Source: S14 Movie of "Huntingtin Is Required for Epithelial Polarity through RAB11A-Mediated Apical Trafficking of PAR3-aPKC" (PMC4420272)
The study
The authors ask what huntingtin (HTT) does in epithelial polarity and membrane trafficking, using mouse mammary gland and cultured cells, including MDCK (dog kidney) cells grown in Matrigel as 3-D cysts, also called acini.

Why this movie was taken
It belongs to a set comparing RAB11A variants in control and HTT-depleted cysts. Here a 4-day cyst of MDCK cells with stable HTT knockdown (shHTT2) was transfected with GFP-tagged wild-type RAB11A and given FM4-64, a lipophilic dye that labels membranes and vesicles taken up from them, for 30 min before imaging. One greyscale panel is shown, presumably FM4-64; the channel is not labelled. Spinning-disk confocal, 60x objective; maximum projections of 50 planes (0.6 µm apart in the caption, 1 µm in the methods). Stacks were taken every 5 min for 2 h, but this file has only 4 frames, with no clock or scale bar, so the time between frames is unsure.

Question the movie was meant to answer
In an HTT-depleted cyst expressing wild-type RAB11A, where is the dye found, and does its distribution change over time?

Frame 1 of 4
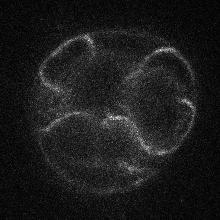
This small epithelial cyst was built by MDCK cells, which in Matrigel normally point their basal surfaces outward at the matrix and their apical surfaces inward around a shared lumen. In such cysts, RAB11A regulates the delivery of apical proteins from recycling endosomes to the nascent lumen [PMC6262019]; HTT is thought to help couple RAB11A vesicles to microtubule transport. The experiment asks whether, with HTT depleted, added wild-type RAB11A supports inward traffic. FM4-64 inserts into exposed plasma membrane and cannot readily cross the bilayer, so dye in the interior of the cell should have arrived by endocytosis, and dye collecting at a lumen would suggest transcytosis, if tight junctions seal the paracellular route.

After the 30 min dye exposure, the label, presumably FM4-64, still lies mainly in plasma membrane: it traces the outer, matrix-facing surface and the lateral contacts among a few large cells. Some contacts are brightest, probably because two membranes lie together there and the projection stacks sloping membrane. The cytoplasm carries only faint, grainy signal, with no distinct endosomes or cluster, and no dye-lined central lumen is evident. The dark central area could be cell body or unlabelled lumen. At one outer edge a short inward fold meets a faint arc that sets off a dark peripheral crescent from a large rounded compartment. The fold is therefore probably a contact between two cells, though a cleavage furrow is possible.

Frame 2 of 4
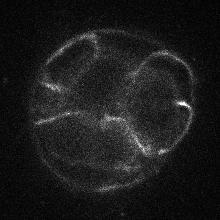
The HTT-depleted cells still hold the dye mainly in their plasma membranes, but one short membrane infolding at the cyst periphery has become much more strongly labelled. It stays joined to the matrix-facing surface and reaches only slightly deeper, so membrane has probably become concentrated or more tightly apposed there rather than invaginating far. The limited deepening weakens the cleavage-furrow idea without excluding it, since the interval is uncertain. Local delivery of recycled membrane could produce the same brightening, as could a cell boundary tilting so that more membrane overlaps in the projection; without the GFP-RAB11A channel, a RAB11A role cannot be judged.

Elsewhere, the cells keep their arrangement while some contacts and outer margins shift modestly, consistent with small adjustments in tension and adhesion. The cell interiors remain faint and grainy, with no distinct endosomes and no dye-lined central lumen, so inward transcytosis is not evident so far.

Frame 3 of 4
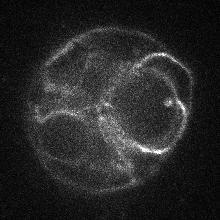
The cells are shifting or tilting against one another while most of the dye stays at their borders. The large rounded compartment, faintly set off from its dark peripheral crescent since the first frame, now has a nearly continuous outline because the curved membrane between them has sharpened. The crescent is probably part of a neighbouring cell. The arc meets the margin near the former infolding, which favours a cell boundary there over local membrane accumulation. Cleavage remains possible, as does cyst rotation or a focus shift bringing another level of the boundary into view.

The bright infolding is no longer seen as a continuous strip. A small dye-positive spot lies just inside the rounded compartment, near where its tip had been, apparently detached from the surface. It could be an endocytic compartment or a membrane fold cut in cross-section; one frame cannot separate these.

Diffuse label has broadened along the central contacts, probably from tilted, overlapping membrane. The interior as a whole has also gained roughly 10 to 20% relative to the outer surface, so some uptake into unresolved vesicles may add to the blur. The rounded compartment could itself be a small lumen, but its rim is uneven and its interior is as bright as nearby cell bodies, so delivery to a shared apical surface is still not evident.

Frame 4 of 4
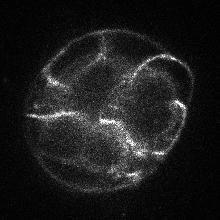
The cells still hold the dye mainly at their lateral contacts and outer surfaces, and several blurred contacts have regained their earlier form. The central contact again slants between neighbouring cells as a sharp, bright line closely matching its shape in frame 2, which favours tilted membrane over a cloud of vesicles as the main source of the blur. In the upper cell region, the contact that ran inward from the outer margin in frames 1 and 2 is visible again, now meeting the margin slightly farther along and forking at its inner end. It is probably the same junction back in view rather than a new division.

The separate spot in the rounded compartment is gone, and a short hook joined to its edge lies nearby, so a membrane fold now seems likelier than an endosome.

Although the contacts are sharp again, the interior stays about a quarter brighter relative to the outer surface than in frames 1 and 2. Grainy label surrounds rounded dark areas, probably nuclei, so slow endocytic uptake into the cytoplasm is plausible, though out-of-focus membrane could contribute. The short bright central segment could be early apical membrane, but it continues into a lateral contact and encloses no lumen. Wild-type RAB11A is thus accompanied by at most a modest, diffuse inward gain, not clear delivery to a lumen. That fits a need for HTT in this transport, but one cyst without the GFP channel cannot establish it.

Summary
In MDCK cysts, RAB11A regulates delivery of membrane and apical proteins from recycling endosomes to a shared lumen [PMC6262019], and HTT is thought to help couple these endosomes to transport. FM4-64 entering from outside can report that route, because its arrival deep inside cells requires endocytosis if junctions are sealed.

In this HTT-depleted cyst, the presumed dye stayed mainly on lateral contacts and matrix-facing membranes. In frame 1, cell interiors were faint and grainy, and a faint arc already set off a dark peripheral crescent from a rounded compartment. In frame 2, a short peripheral infolding brightened selectively. In frame 3, several contacts blurred, the arc sharpened, and a spot appeared inside the rounded compartment. In frame 4, contacts sharpened again, the spot was gone and a hook lay near the former fold. Interior signal rose about a quarter relative to the outer surface between the first two frames and the last. No clear dye-lined lumen formed. The frames span 15 min if consecutive at 5 min intervals; sampling across the 2 h is likelier, because the related files opened also hold only four frames.

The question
Partly answered. With HTT depleted and wild-type RAB11A reportedly expressed, the dye lies mainly at lateral contacts and the outer surface in all four frames. Its inward gain is modest and diffuse, perhaps slow uptake into cytoplasm, and does not build a clear apical ring. The companion movies show what delivery looks like. A control cyst with wild-type RAB11A has a closed dye-lined lumen by frame 2, which then brightens, and an HTT-depleted cyst with RAB11A Q70L builds a bright lumen ring by frames 3 and 4. Interior signal relative to the outer surface rises about 1.8-fold and 2.5-fold in those cysts, against about 1.25-fold here. The HTT-depleted cyst without added RAB11A also keeps bright contacts and gains grainy interior label, so wild-type RAB11A gives no obvious rescue. These are single cysts, brightness is scaled frame by frame, and this cyst lacks an obvious central lumen to begin with. Sparse timing, an unlabelled channel and thin outlines resembling one optical section could hide small vesicles. The movie alone cannot show that HTT loss is the cause.

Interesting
First, the peripheral infolding is present in frames 1 and 2, a hook occupies nearly the same place in frame 4, and the arc ends there throughout. It may be a stable junction between two cells rather than an endocytic site. The rounded compartment behind it could be a cell or a small, poorly labelled lumen: its rim is only two to three times brighter than its interior, against five to twelve times for the lumens in the control and Q70L cysts. Confidence is moderate for the junction and low for the lumen; E-cadherin, ZO-1, podocalyxin and nuclear labelling with full stacks would test both.

Second, contacts blur or vanish in frame 3, then largely return in frame 4. The cyst may have tilted or rotated back and forth, or its lateral walls may have bent reversibly. Confidence in the change is high, but in its cause low, because focus drift could mimic it. Tracking nuclei and matrix beads in 3-D would separate these.

Third, a short segment where the contacts converge is bright in frames 1, 2 and 4. It could be an apical initiation site that has not opened, or just overlapping membranes. Confidence is low; podocalyxin, PAR3 and GFP-RAB11A imaging would distinguish them.

